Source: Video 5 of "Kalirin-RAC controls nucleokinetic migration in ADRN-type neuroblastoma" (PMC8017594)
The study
The authors film cultured human neuroblastoma cells and use RNAi and inhibitors to ask how the cells move, how the nucleus is positioned during movement, and what part RAC1, ROCK and kalirin (an activator of RAC1) play.

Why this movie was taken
It compares cells under six conditions. All are IMR-32_NM, an adrenergic-type, MYCN-amplified line expressing histone H2B fused to a fluorescent protein (nuclear marker). Top row: vehicle control, ROCK inhibitor (Y27632), RAC1 inhibitor (NSC23766). Bottom row: RAC1 siRNA, kalirin-GEF1 inhibitor #1 (ITX3), kalirin-GEF1 inhibitor #2 (NPPD). Images are greyscale transmitted light; bright filled areas in some panels may be the nuclear marker overlaid, but this is not stated. The dense mass at the left of each panel is probably a spheroid edge (not stated for this movie). Background brightness differs between panels. The printed clock runs 0 to 500 min over 201 frames (about 2.5 min per frame if even). Scale bar 100 µm.

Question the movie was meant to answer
Does each treatment change how the cells and their nuclei move, or the shape of the cells, compared with control, and if so how?

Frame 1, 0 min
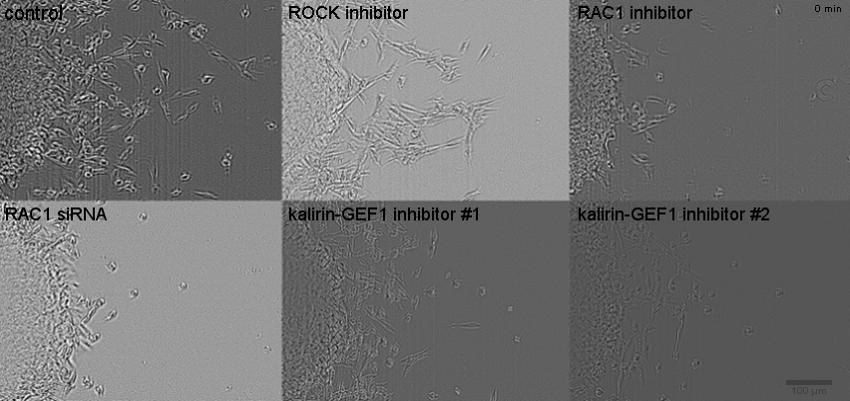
These neuroblastoma cells are leaving a dense mass, probably a spheroid edge, and spreading over open substrate. In other migrating cells, RAC1 drives branched-actin protrusion at the front, and kalirin's GEF1 domain helps load RAC1 with GTP. ROCK activates myosin II, which retracts the rear and can help squeeze or pull the nucleus forward. Immature neurons often move in two steps, extending a leading process before the nucleus follows, and these neural-crest-derived cells may do the same. The treatments therefore test protrusion against contraction.

The populations already differ, so the drugs and siRNA have probably been acting for some time, although unequal starting outgrowth could contribute. Control cells have scattered widely, mostly singly or in loose groups, as a mix of rounded and short spindle-shaped cells. ROCK-inhibited cells are long and thin and lie in connected, branching streams with tapering processes at the tips, as expected if weak contractility leaves tails unretracted. RAC1-inhibited and RAC1-siRNA cells mostly stay at the margin, with few beyond it, consistent with poor protrusion. Under both kalirin inhibitors, some slender cells have left the mass, fewer and less far than in control. Nuclei cannot be distinguished reliably here, and one frame cannot show speed or nuclear movement.

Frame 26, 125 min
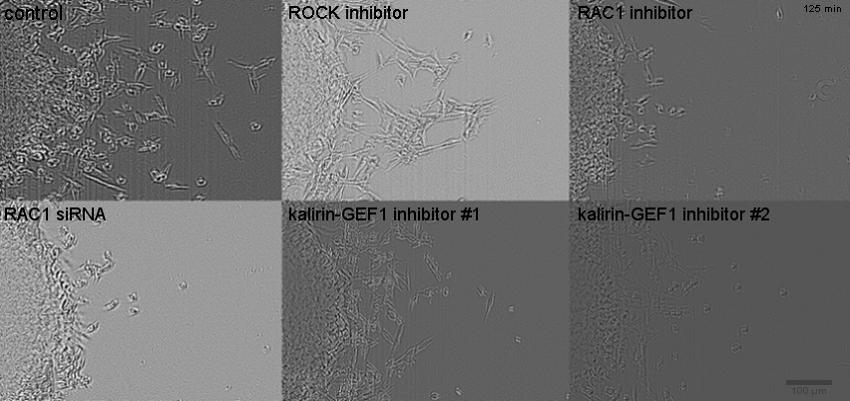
Control cells keep remodelling their contacts and shape while they move. A few near the front link into a thin chain by 20 min, and it holds until about 85 min. By 105 min it has collapsed into a compact cluster, then loosened again. Such quick stretching and shortening fits protrusion coupled to ROCK–myosin contraction, though force is not measured here.

ROCK-inhibited cells rearrange within their streams, but the network persists and its farthest tip barely advances. Long shape therefore does not mean fast outward movement; the cells probably extend well but release or retract poorly.

RAC1-inhibited cells still shift and change shape near the margin, many now shorter, with little net spread. A few RAC1-siRNA cells extend and move just beyond the edge, so motility is reduced, not abolished; residual RAC1 is one possibility. Cells under kalirin inhibitor #1 still stretch and reorient outside the mass, while faint contrast limits judgement of #2. Nuclear movement remains unresolved.

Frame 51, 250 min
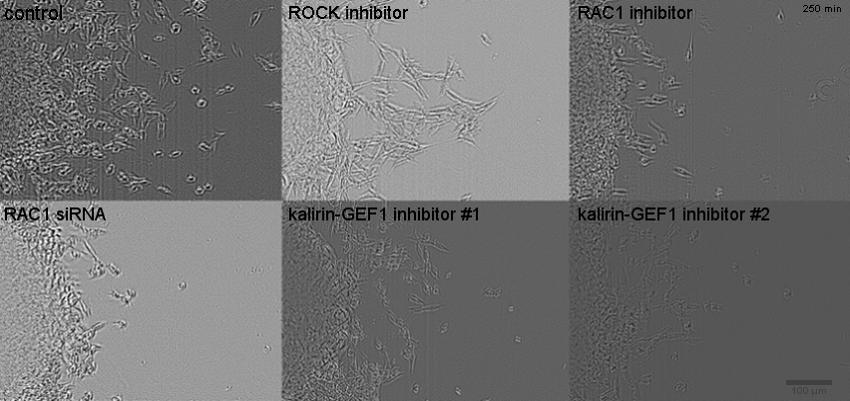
Control cells keep making and breaking contacts as they move. Several behind the front join into an arc by 165 min, then into branching chains at 190–210 min, which have partly broken up into short spindles and rounded cells by 250 min. Protrusion, adhesion and retraction thus appear to cycle within tens of minutes.

ROCK-inhibited cells also remodel: the spindle closing the lower side of the gap behind the tip pulls back by 145 min, so the ring opens. Cells then extend across it from both sides, and the gap is largely filled by 215–225 min, while slender strands form between the upper stream and the tip group. Retraction is therefore possible under the drug, yet the farthest tip hardly advances, so cells extend and exchange places without carrying the front outward.

RAC1-inhibited cells now include more outward-pointing spindles, some slightly farther out, so the earlier "little net spread" becomes slow spread. RAC1-siRNA cells outside the margin stretch, then regroup by 190 min with little net gain. Under kalirin inhibitor #1, cells form transient chains, some running along the margin; #2 cells extend a thin outward strand. Both therefore retain protrusion. Nuclear movement remains unresolved.

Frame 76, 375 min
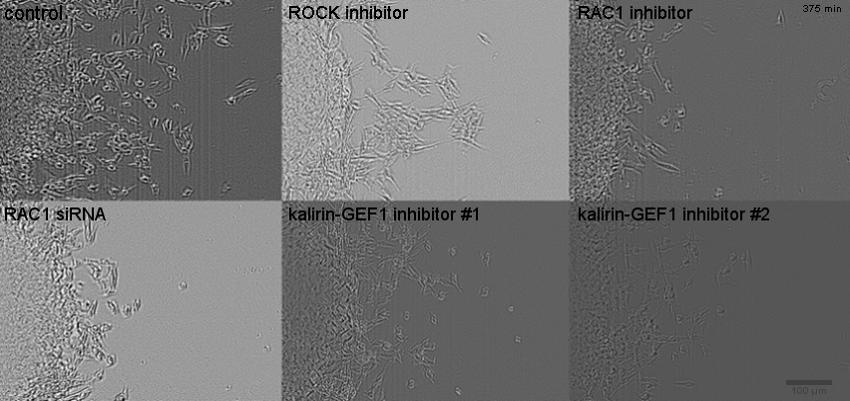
Control cells keep switching shape within about 20 minutes, yet their front gains little net ground in view. A chain links them at 270 min and has broken by 290; a long spindle forms near the front by 310, and by 355 only shorter cells remain there. Extension followed by rapid shortening is consistent with intact contractility, though cells leaving the field would hide net advance.

ROCK-inhibited cells draw closer together: thin streams become thicker, side-by-side clusters by 375 min, and the farthest tip pulls back slightly. Residual contractility or cell–cell adhesion could do this, so retraction is not abolished.

RAC1-inhibited cells extend, round up and re-extend without clear net gain, so the "slow spread" reported earlier was probably mostly back-and-forth motion. RAC1-siRNA cells likewise regroup into an arc near the margin. Under kalirin inhibitor #1, spindles shorten by 335–355 min, then a chain forms; #2 cells still elongate, some parallel to the margin. Protrusion thus persists, but nuclear movement remains unresolved.

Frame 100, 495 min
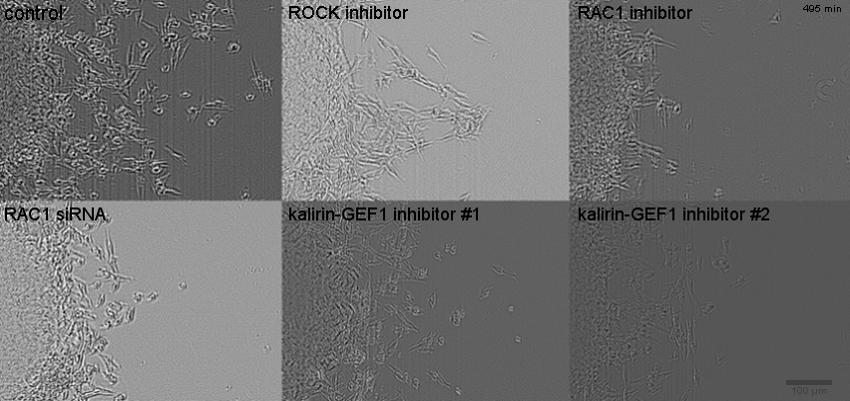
Control cells go through another cycle of linking and release. By 435 min they form a long, thin chain reaching the edge of view, by 455 it has broken into short groups, and by 495 the outer cells are a mix of spindles and rounded cells. The links are therefore short-lived, consistent with adhesion and contraction turning over quickly.

ROCK-inhibited cells reverse their earlier clustering: they draw out into long, straight strands that meet at the outer tip, enclosing an open gap. The tip gains almost no ground, and a separate spindle lying level with it in open space stays elongated but nearly still, so poor displacement is not only due to tethering by neighbours.

RAC1-inhibited cells project parallel spindles from the margin without clear net advance. RAC1-siRNA cells also elongate, and a few edge slightly outward. Under kalirin inhibitor #1, the chain breaks up and a spindle appears among the outermost cells; #2 cells align in long strands along the margin, so they still elongate. Nuclear movement remains unresolved.

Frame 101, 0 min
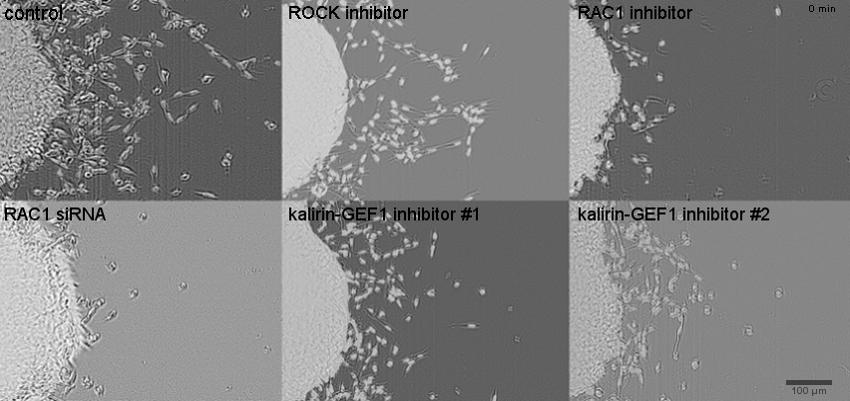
The clock returns to 0, so this is not a biological jump back; the same fields are replayed with the nuclear marker overlaid, and the cells recur one for one. Compact bright ovals, about 18 by 10 µm, fill only part of each elongated cell, as expected for H2B-labelled nuclei.

Nuclear position can therefore be read now. ROCK-inhibited cells at the outer tip send thin processes ahead, with the foremost nucleus about 30 µm behind the farthest process, and others hold nuclei at intervals along narrow strands. Under kalirin inhibitor #1, an isolated spindle carries its nucleus toward its outward end and trails a long process back toward the mass. That cell thus has a front and a rear, with the nucleus already moved up, instead of a nucleus left behind. RAC1-inhibited nuclei remain mostly close to the margin. Control nuclei are dimmer but widely scattered, and cells under #2 are clearly scattered.

RAC1-siRNA cells beyond the margin carry little visible marker, so their nuclei cannot be followed well. At 495 min in the first pass they reached farther out than here, which is a slow spread.

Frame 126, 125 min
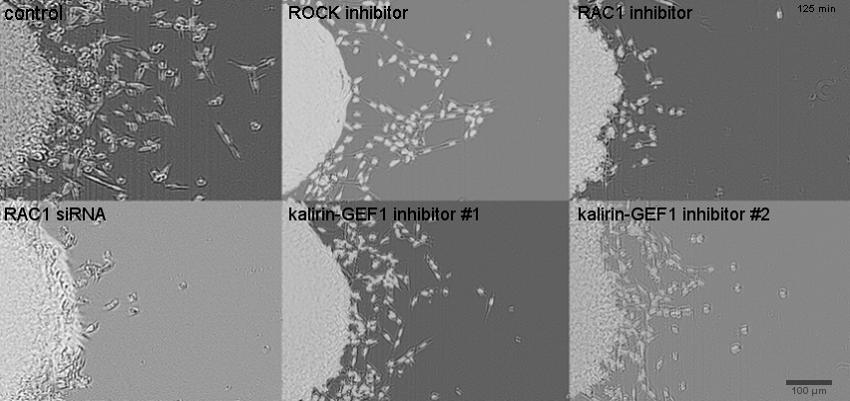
Nuclei under ROCK inhibition are still mobile, but they mostly rearrange within the streams. A nucleus at the end of a side branch gradually moves up to join the outer-tip group by 125 min. The foremost nucleus stays roughly 20–35 µm behind the farthest process, and both gain almost no ground. Protrusion and nuclei therefore stall together here; the nucleus does not fall progressively behind.

The isolated spindle under kalirin inhibitor #1 shortens by 60 min as its long inward process withdraws, while its nucleus holds its outward position. It then moves outward and elongates in a new direction by 125 min. Its body and nucleus can still translocate by extension followed by rear retraction, so inhibition does not abolish movement. A long #2 spindle near the margin is lost by about 105 min, probably by shortening.

RAC1-inhibited nuclei stay near the margin, with the foremost edging out slightly. RAC1-siRNA cells regroup. The control chain again breaks between 85 and 105 min, confirming the replay.

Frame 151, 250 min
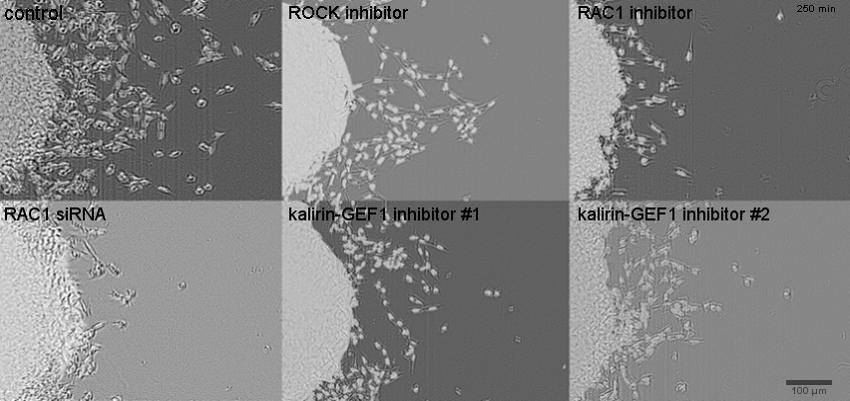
Cells under RAC1 inhibitor can still carry their nuclei outward, though few do so. A spindle below the main group moves its nucleus about 75 µm away from the margin between 145 and 250 min. Another cell enters view above the group by about 205 min. It moves along the margin with its nucleus near the front and draws out an increasingly long, thin tail. It translocates forward but fails to bring in its rear, so RAC1 inhibition leaves nuclear movement possible. Incomplete inhibition or RAC1-independent protrusion could explain such cells.

ROCK-inhibited cells string nuclei along thin strands, which link the upper stream to the tip group around open gaps by 250 min. One nucleus moves up into the pointed leading process by about 160 min and stays roughly 20 µm behind its end. The tip itself barely advances, so nuclei mainly redistribute within the network.

Under kalirin inhibitor #1, the isolated spindle shortens beside its rounded neighbour and the pair stays put, while others form a chain along the margin. Under #2, a rounded cell crosses about 290 µm of open space between 110 and 190 min. Other rounded cells nearby stay still, so it has probably lost its grip and is drifting. RAC1-siRNA cells stretch processes, with little net gain. Control chains cycle as before.

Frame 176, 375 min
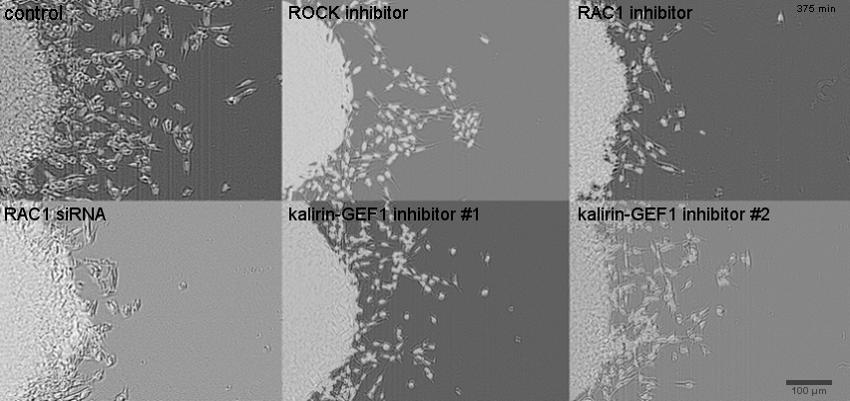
ROCK-inhibited cells at the outer tip withdraw their leading processes, and the nuclei go back with them. Until about 320 min a pointed process still leads, with a nucleus inside it. By 340–355 min it has shortened, and by 375 tip and foremost nucleus have both drawn back about 25–30 µm into a compact, ring-like cluster. Residual contractility or cell–cell adhesion probably does this; the drug seems to spare some retraction but leave little advance.

A RAC1-inhibited cell with a long tail loses its hold at the front: between 290 and 300 min its nucleus snaps back about 85 µm along its own tail. The tail was evidently anchored and under tension, so contraction probably persists while the front adheres weakly. Two marker-positive bodies then draw apart there, either a division or two cells separating. The escapee below the main group gains about 30 µm more by 295 min, then falls back about 50 µm by 370, so its advance is not held.

Under kalirin inhibitor #1, the resting pair separates by 290 min: one cell apparently moves away while the other remains. Under #2, the outermost rounded cell, still until about 250 min, covers over 120 µm by 290 and leaves view. It takes a similar path and speed to the earlier rounded cell, so drift is likelier than migration. RAC1-siRNA cells regroup near the margin, and control chains cycle as before.

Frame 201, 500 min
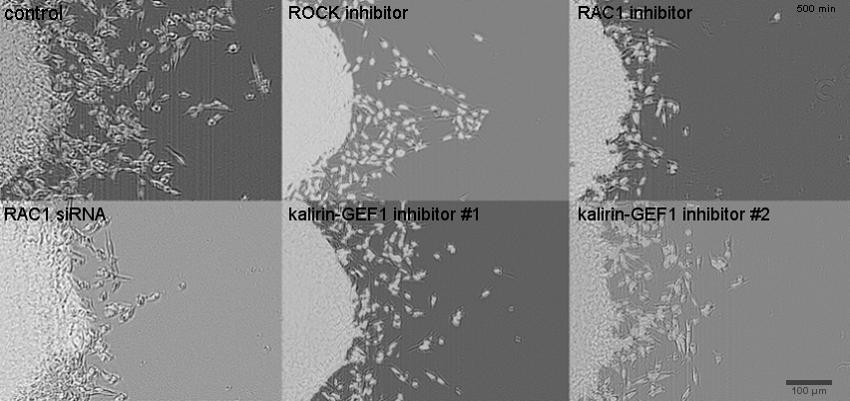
Nuclei under ROCK inhibition stay mobile inside the network, and their packing does not last. The ring at the outer tip loosens by 440 min. The cells above it then draw out until, by 500 min, their nuclei lie almost in single file along a strand running to the tip. The tip gains only about 10–20 µm and does not pass its position at 0 min. Cells adhering to one another while extending, with weak contractility, could produce such strands.

RAC1-inhibited spindles shorten again and the foremost cells end little farther out. RAC1-siRNA cells pull back slightly, then re-extend until the outermost lie in a short row roughly 45 µm farther than at 375 min, so residual motility remains.

Under kalirin inhibitor #1, cells apparently break from the chain's tip, move outward by 440, then come back about 50 µm. Advance here is readily reversed, although reversals are also common in control cells. With #2, a third rounded cell covers about 80 µm in open space between 440 and 460 min. It follows nearly the same heading and speed as the two earlier ones, which points to a detached cell drifting and not to active migration. Control chains link and break as before.

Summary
Neuroblastoma cells leave a dense mass, probably a spheroid, through repeated protrusion, adhesion and retraction. In other cells, RAC1 drives protrusion and ROCK–myosin drives retraction; in migrating neurons actomyosin behind the nucleus can push it forward (PMC7490296). The movie plays 0–500 min twice over the same fields, the second time with the nuclear marker, so the second pass is not independent evidence.

Control cells are widely scattered at 0 min and keep linking into chains that break within tens of minutes. ROCK-inhibited cells stay long and networked. Their nuclei pack into a ring by about 355–375 min and string out by 500 min, yet the outer tip ends no farther out than at 0 min.

RAC1-inhibited cells extend and shorten near the margin; one that trails a long tail snaps back about 85 µm at 290–300 min. More RAC1-siRNA cells cross the margin with time, and the outermost end about 50 µm beyond the foremost cell at 0 min. Under both kalirin inhibitors the outermost front scarcely changes, although the scattered cells lie on average somewhat farther from the mass by the end. The fastest #2 cells are rounded and probably drifting.

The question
The movie answers partly. Shape differs clearly: ROCK inhibition gives long, thin, connected cells, against the mixed round and spindle-shaped control cells (0, 250 and 500 min). Outgrowth is smallest under the RAC1 inhibitor and siRNA and intermediate with both kalirin inhibitors. Much of that contrast exists at 0 min, so earlier treatment or unequal starting outgrowth may explain it.

Nuclei can be followed in the second pass except under RAC1 siRNA, where the marker is weak. Control nuclei move most: typical displacement in 30 min is about 13–16 µm, against 9–12 µm under the ROCK, RAC1 and kalirin inhibitors. ROCK-inhibited nuclei are among the slowest and drift slightly inward. The foremost ROCK-inhibited nucleus stays about 15–35 µm behind the process tip throughout, so no growing nuclear lag is shown. Crowding limits tracking, and one field per condition allows no test of the treatments.

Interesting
1. *The ROCK-inhibited network stalls at its tip while nuclei keep shuffling inside it (0 to 500 min).* Nuclei far from the mass fall from about 23 to 18. Tip cells may fail to release their adhesions, or neighbours may hold them. I am fairly sure of the stall, unsure of the cause. Laser-cutting the links, washing out the drug, or imaging paxillin would separate these.

2. *Control cells form chains that soon break.* Contact might guide followers briefly, or cells may simply collide. I am confident of the short lifetimes, not of guidance. Compare speed and direction inside and outside chains, then block N-cadherin or NCAM.

3. *A RAC1-inhibited cell recoils along its tail (290–300 min), and another loses most of the ground it gained (295–370 min).* RAC1 may be needed to hold the front as well as to extend it, while contraction persists. The recoil is clear; the cause is a guess from one cell. Counting recoils per condition, imaging front adhesions, and adding a ROCK inhibitor to RAC1-inhibited cells would test it. Under kalirin inhibition, by contrast, nuclei turn inward or sideways no more often than in control, so a loss of direction is not supported here.

